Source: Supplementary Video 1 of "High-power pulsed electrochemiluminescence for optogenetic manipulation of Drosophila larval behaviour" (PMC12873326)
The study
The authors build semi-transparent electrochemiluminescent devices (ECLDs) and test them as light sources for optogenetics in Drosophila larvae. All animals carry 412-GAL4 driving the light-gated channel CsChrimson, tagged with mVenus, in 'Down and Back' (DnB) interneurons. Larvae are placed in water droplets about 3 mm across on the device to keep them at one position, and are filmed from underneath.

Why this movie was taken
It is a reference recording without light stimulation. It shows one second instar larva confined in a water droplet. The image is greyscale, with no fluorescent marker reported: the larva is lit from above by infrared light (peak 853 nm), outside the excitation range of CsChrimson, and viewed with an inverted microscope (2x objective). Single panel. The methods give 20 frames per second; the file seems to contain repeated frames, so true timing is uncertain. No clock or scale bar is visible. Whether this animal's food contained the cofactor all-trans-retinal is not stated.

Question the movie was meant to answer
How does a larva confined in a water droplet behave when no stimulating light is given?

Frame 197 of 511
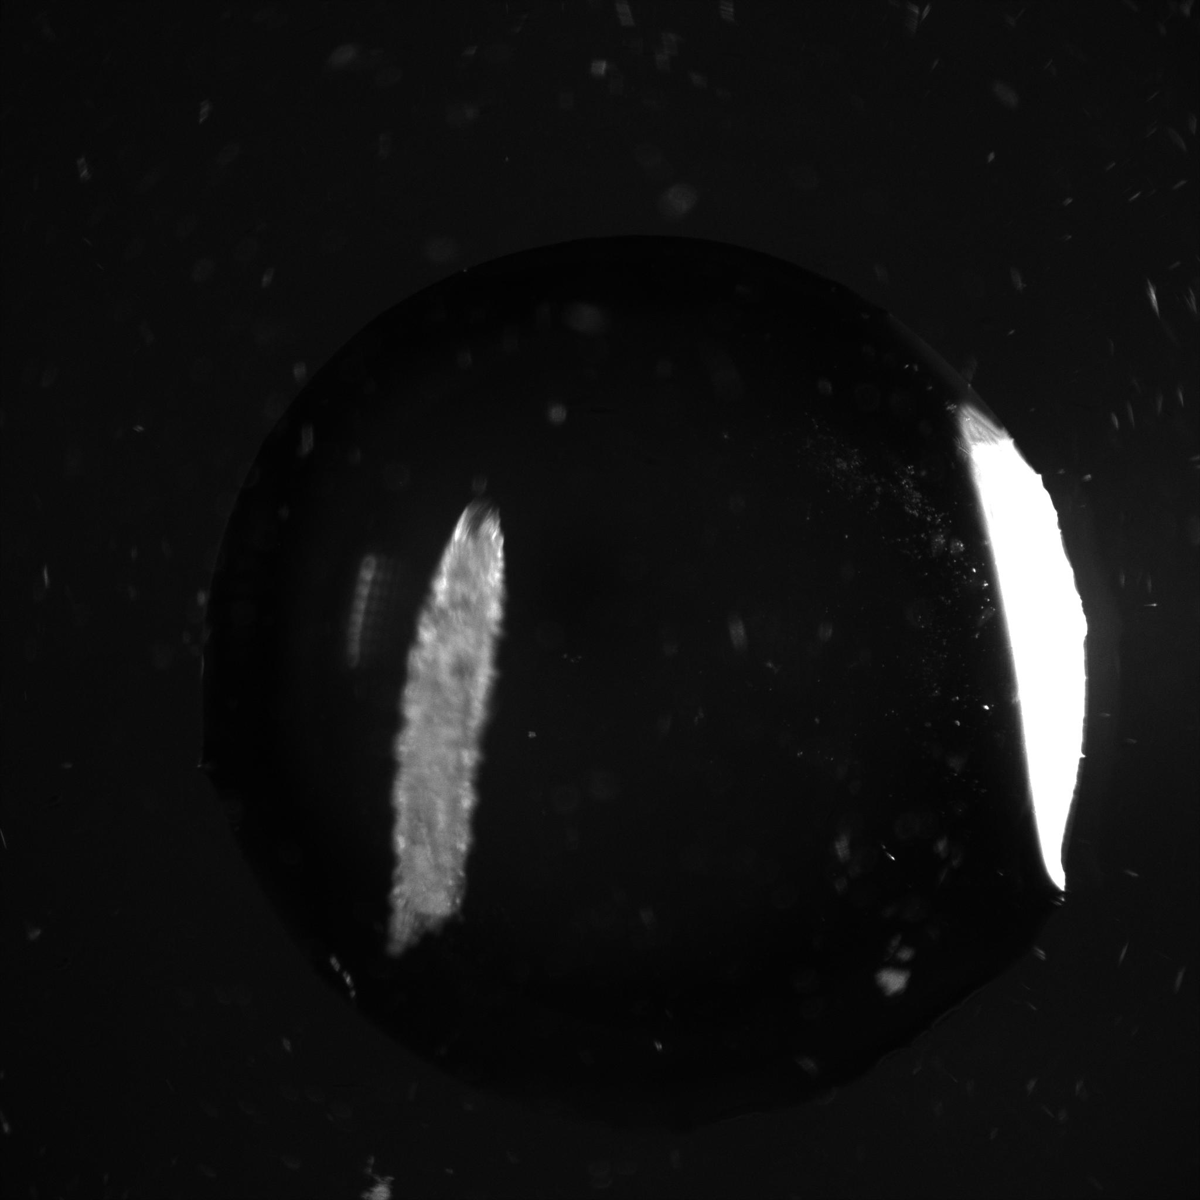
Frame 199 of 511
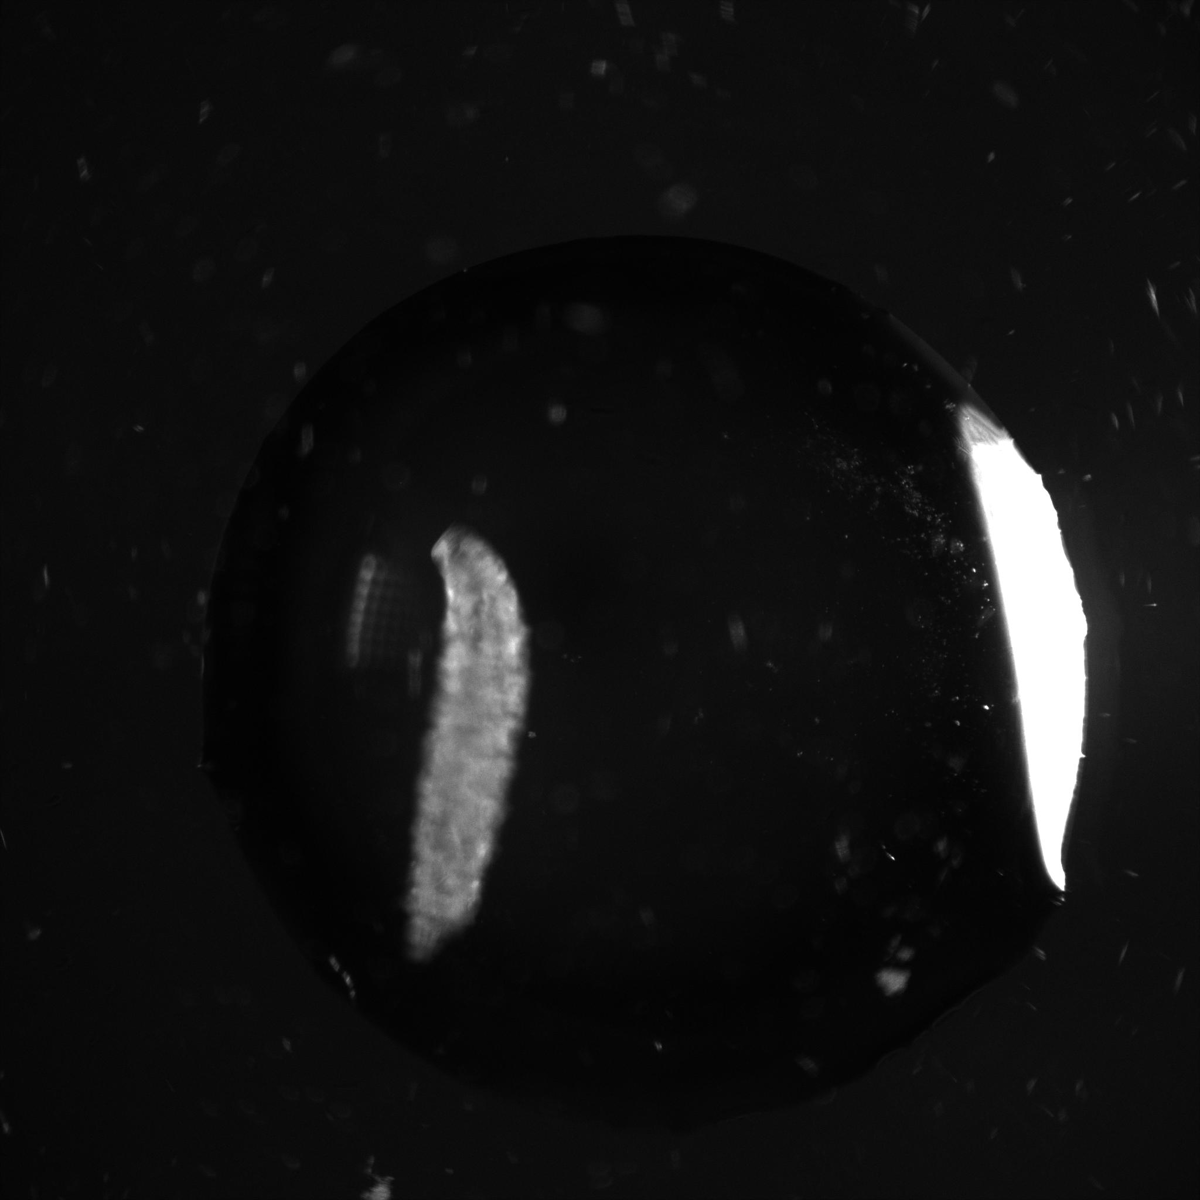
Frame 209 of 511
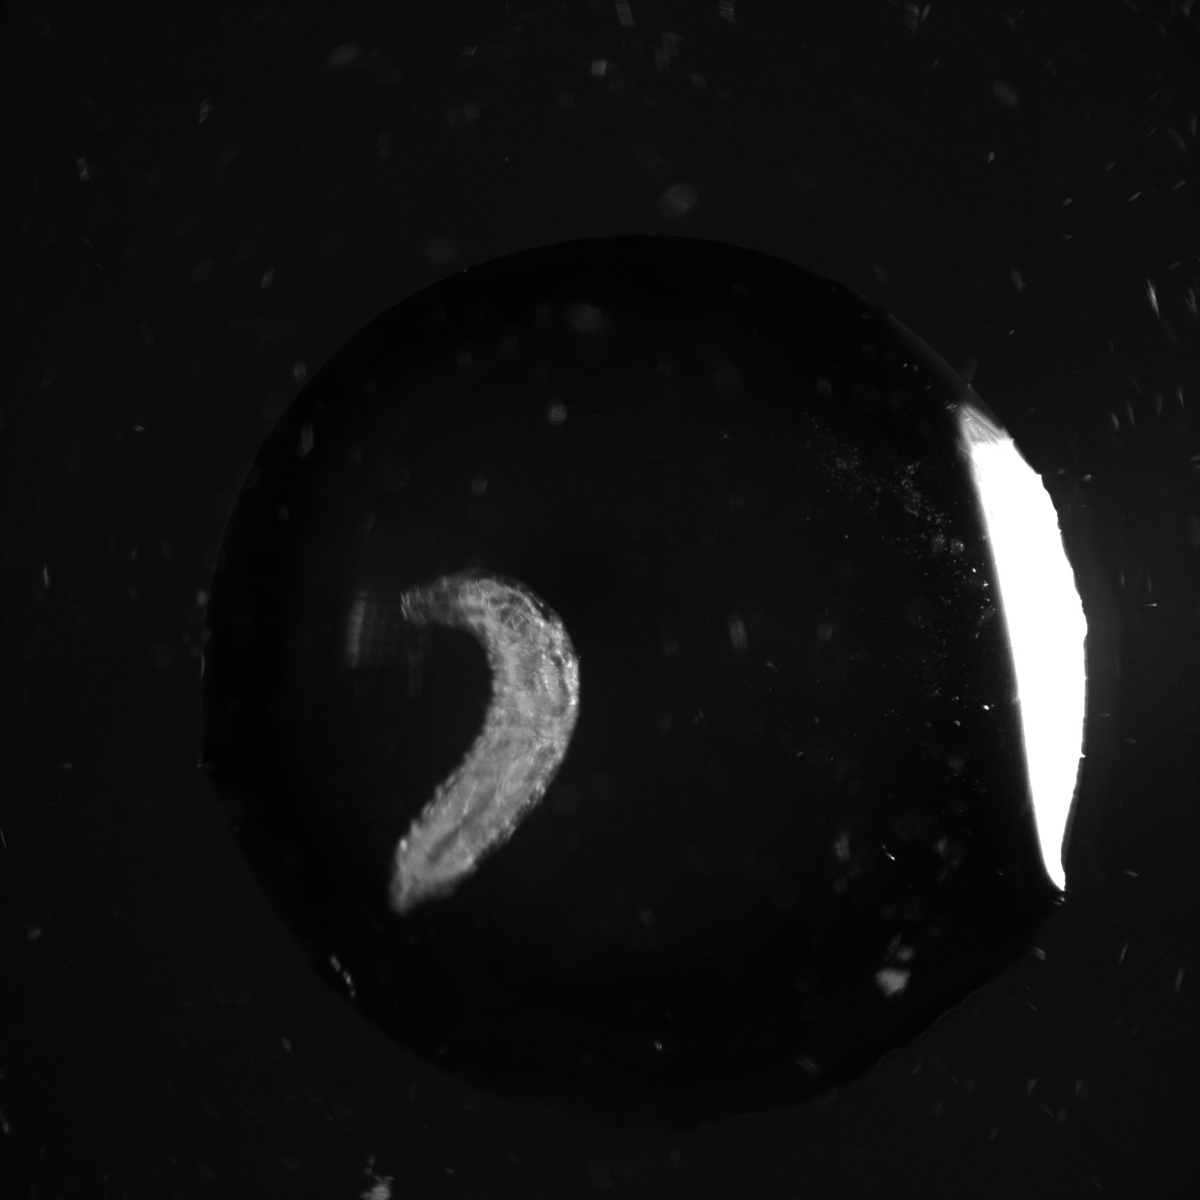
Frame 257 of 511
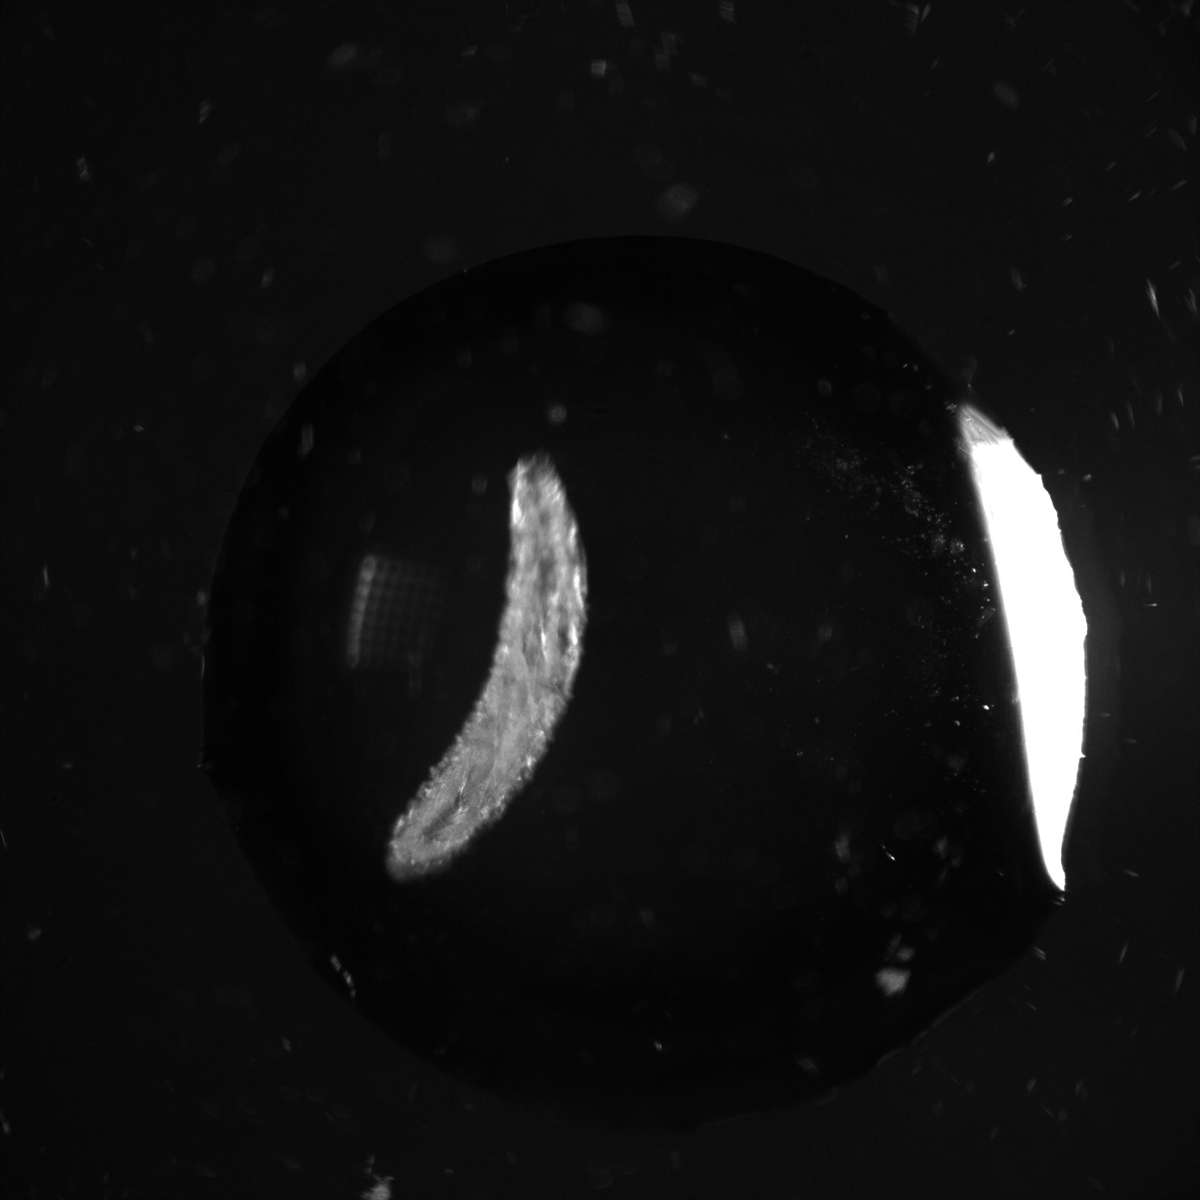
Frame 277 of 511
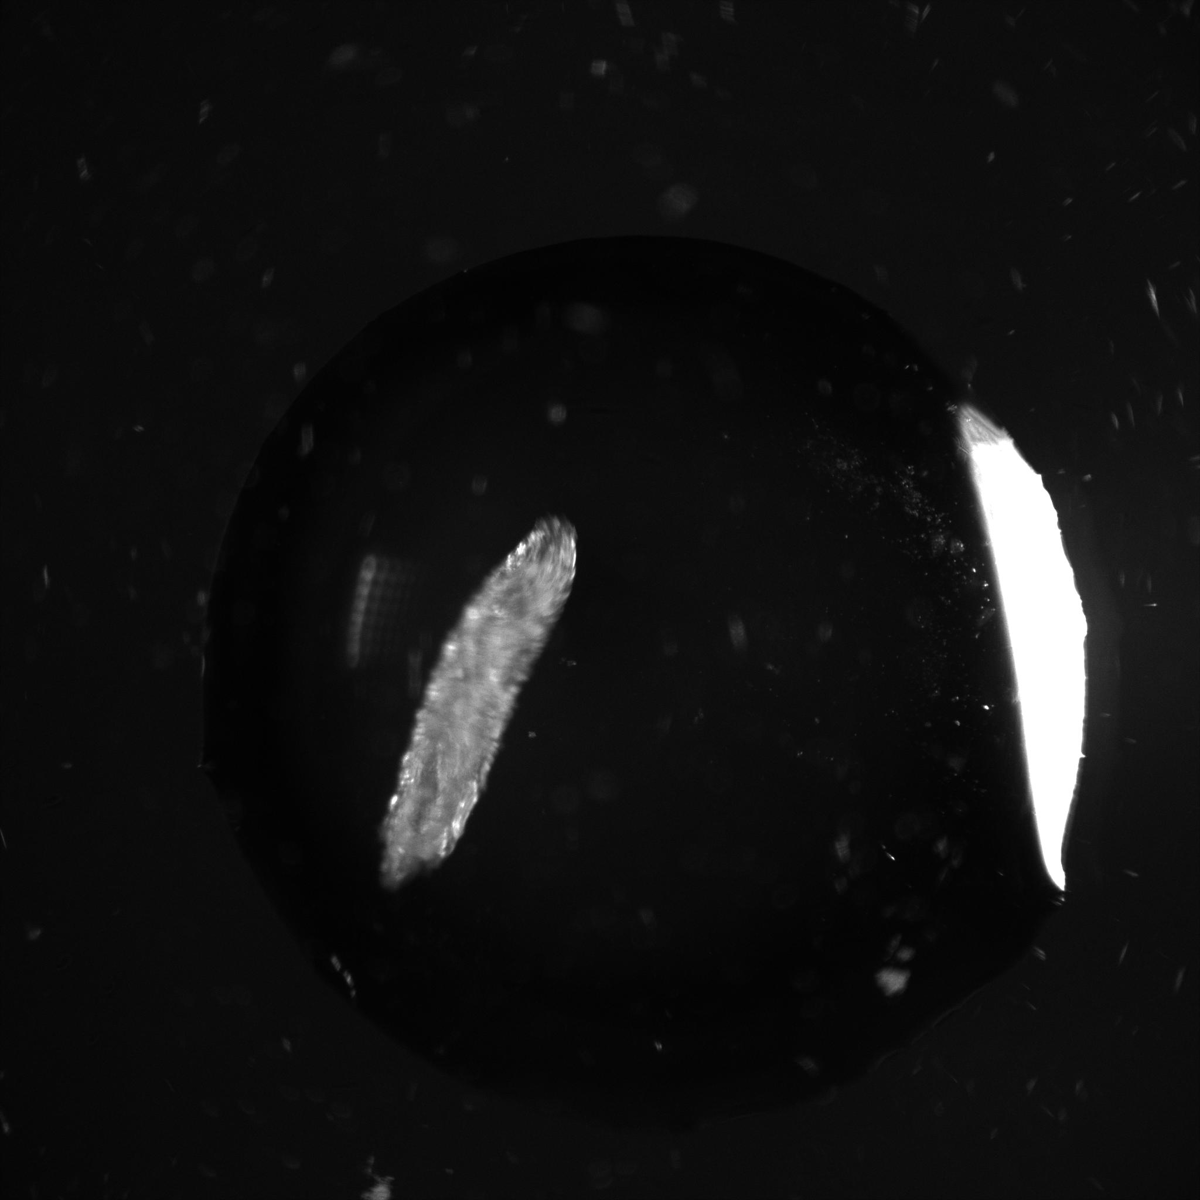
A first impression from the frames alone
A near-identical action sequence occurs twice: short straight body in profile, snap to the spiracle side, deep U-bend, front-first release. Frames: around 197-199 and again around 361-365 the larva is nearly straight and shortened, with a blunt head and the spiracles on one edge of the tail. Within a few frames the front hooks toward that same edge. By 219 and 379-391 the body is a near-U, with paired bright points and dark rods at the head, and the spiracles are nearer mid-tail. The front then opens while the rear stays curled (248, 409-415). Knowledge: posterior spiracles are dorsal, so the first hook is dorsal at the rear, while the U is probably lateral. Inference: this may be one stereotyped program (retract, turn into profile, snap, turn back, uncurl), such as an attempt at self-righting or an aborted roll, rather than unrelated bends. The notes describe each occurrence but do not recognise the repeat. There are only two instances in one animal.

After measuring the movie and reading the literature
Larva in droplet alternates left and right turns
A fly larva in a water droplet twice swings from a right bend into a deep left U-bend, but a mirror-image swing lies between the two, so the repeat looks like side-to-side turning and no special stored sequence is shown.

What speaks against the reading comes first. The reader saw one action sequence occurring twice. Between the two lies a third swing of the same kind in the opposite direction: at frame 277 the larva is again short and straight, then bends right, and its curvature pattern correlates at -0.92 with the first event. The tail knob, taken as the spiracles, is on the left at that point, so the body does not always bend to the spiracle side. Shortening at the swing is only about 6% in one event and 26% in the other. Smooth random series contain a pair this alike in about 10% of cases. With two events that test is weak, so a fixed sequence is unproven, not disproved.

What is seen is real. At 194 and 358 the larva passes quickly from a right bend to a deep left one. The front leads, the curve settles further back, and the front opens first. The two patterns correlate at 0.94. The sign order from 164 to 425 is right, left, right, left.

I first took front-first bending to be the rule. Counting every scored bend does not bear that out: 3 of 7 in this larva and 1 of 1 in the unstimulated first instar run head to tail, but 0 of 6 in the control larva without retinal. The earlier bends in the main movie, 3 of 3, run tail to head in about half a second at the nominal rate, while the body shortens by 10-15%. The other films' light periods of 80 and 120 frames fit 20 frames per second.

The best account, inferred, is ordinary side-to-side exploratory turning. The paper says of these very videos that larvae made peristaltic waves, head sweeps and turns, without describing the alternation. The nearest paper, Lahiri 2011, reports turns that begin with anterior contraction and move backward during crawling. A left-right bending oscillator is part of a recent model. Self-righting also starts at the head, but no full roll was identified and the starting posture is unknown. A DnB-driven bend is unlikely without light. Larvae were partly submerged with air access through the spiracles, so the water surface may shape tail posture.

Muscle activity and cause were not tested. The change in travel direction is the one lead left; it rests on one animal and was noticed after looking at the data.

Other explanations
(a) Self-righting attempt, about 10%. For: roll angle changes; published self-righting begins at the head with back-and-forth bending. Against: no completed 180-degree roll identified. Needed test, not possible here: known starting posture and dorsal contact.
(b) Weak DnB-driven C-bend or aborted roll, about 5%. For: genotype; DnB activation gives C-bends. Against: no stimulating light, infrared outside the excitation range. Retinal status of this animal unknown; no light-off control of another genotype.
(c) One discrete stereotyped programme, about 8%. For: r=0.94. Against: mirror event, uneven shortening and roll, p about 0.10; in S2 6 of 8 length minima had no bend above 32 deg in the next 25 frames, and the other two lie in the one U-bend. Two events give little power, so it is not excluded.
(d) Tracking, focus or splice artefact, about 2%. Bends are plain in raw frames.

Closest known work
PMC3156121 (Lahiri 2011; opened, passages), nearest: turns begin with asymmetric contraction of anterior segments, and the bent region moves backward with later peristaltic waves; stereotyped segment dynamics; large turns >90 deg. Same: front-first, tailward. Differs: crawling on a substrate with temperature changes; in the passages read, no tail-to-head bend.
PMC13480992 (opened, passages): alternating left-right bending, about 0.4 Hz, coupled to crawling, head casts and curved runs from one oscillator. Differs: model and substrate crawling.
PMC4707863 (opened, passages): recurring larval posture motifs, casts and turns on a continuum.
PMC13600696 (opened, passages): self-righting begins at the head; water-unlocked larvae.
PMC5869015 (opened, passages): 412-GAL4/DnB C-bends and rolling on activation.
PMC6636753: search abstract only.
Left as new for the reader's sequence: nothing shown beyond a droplet example.

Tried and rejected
Copied or spliced segment: rejected, no identical consecutive frames and the events differ. Shortening as a trigger: rejected as sufficient; 6 of 8 S2 length minima lack a U-bend. Spiracle-side rule: fails in the mirror event. Excess similarity over phase-randomised series: not found, low power. My own first wording, that bends in droplets generally start at the head: rejected, 4 of 14. First tracking of frames 36-75 and 97-99 was faulty because of a reflection; redone with the reflection masked early and a higher threshold, where head-tip points still fail around 20-26, so only body positions 6-32 were used. S4/S5 midlines not attempted because of the bright pixel.

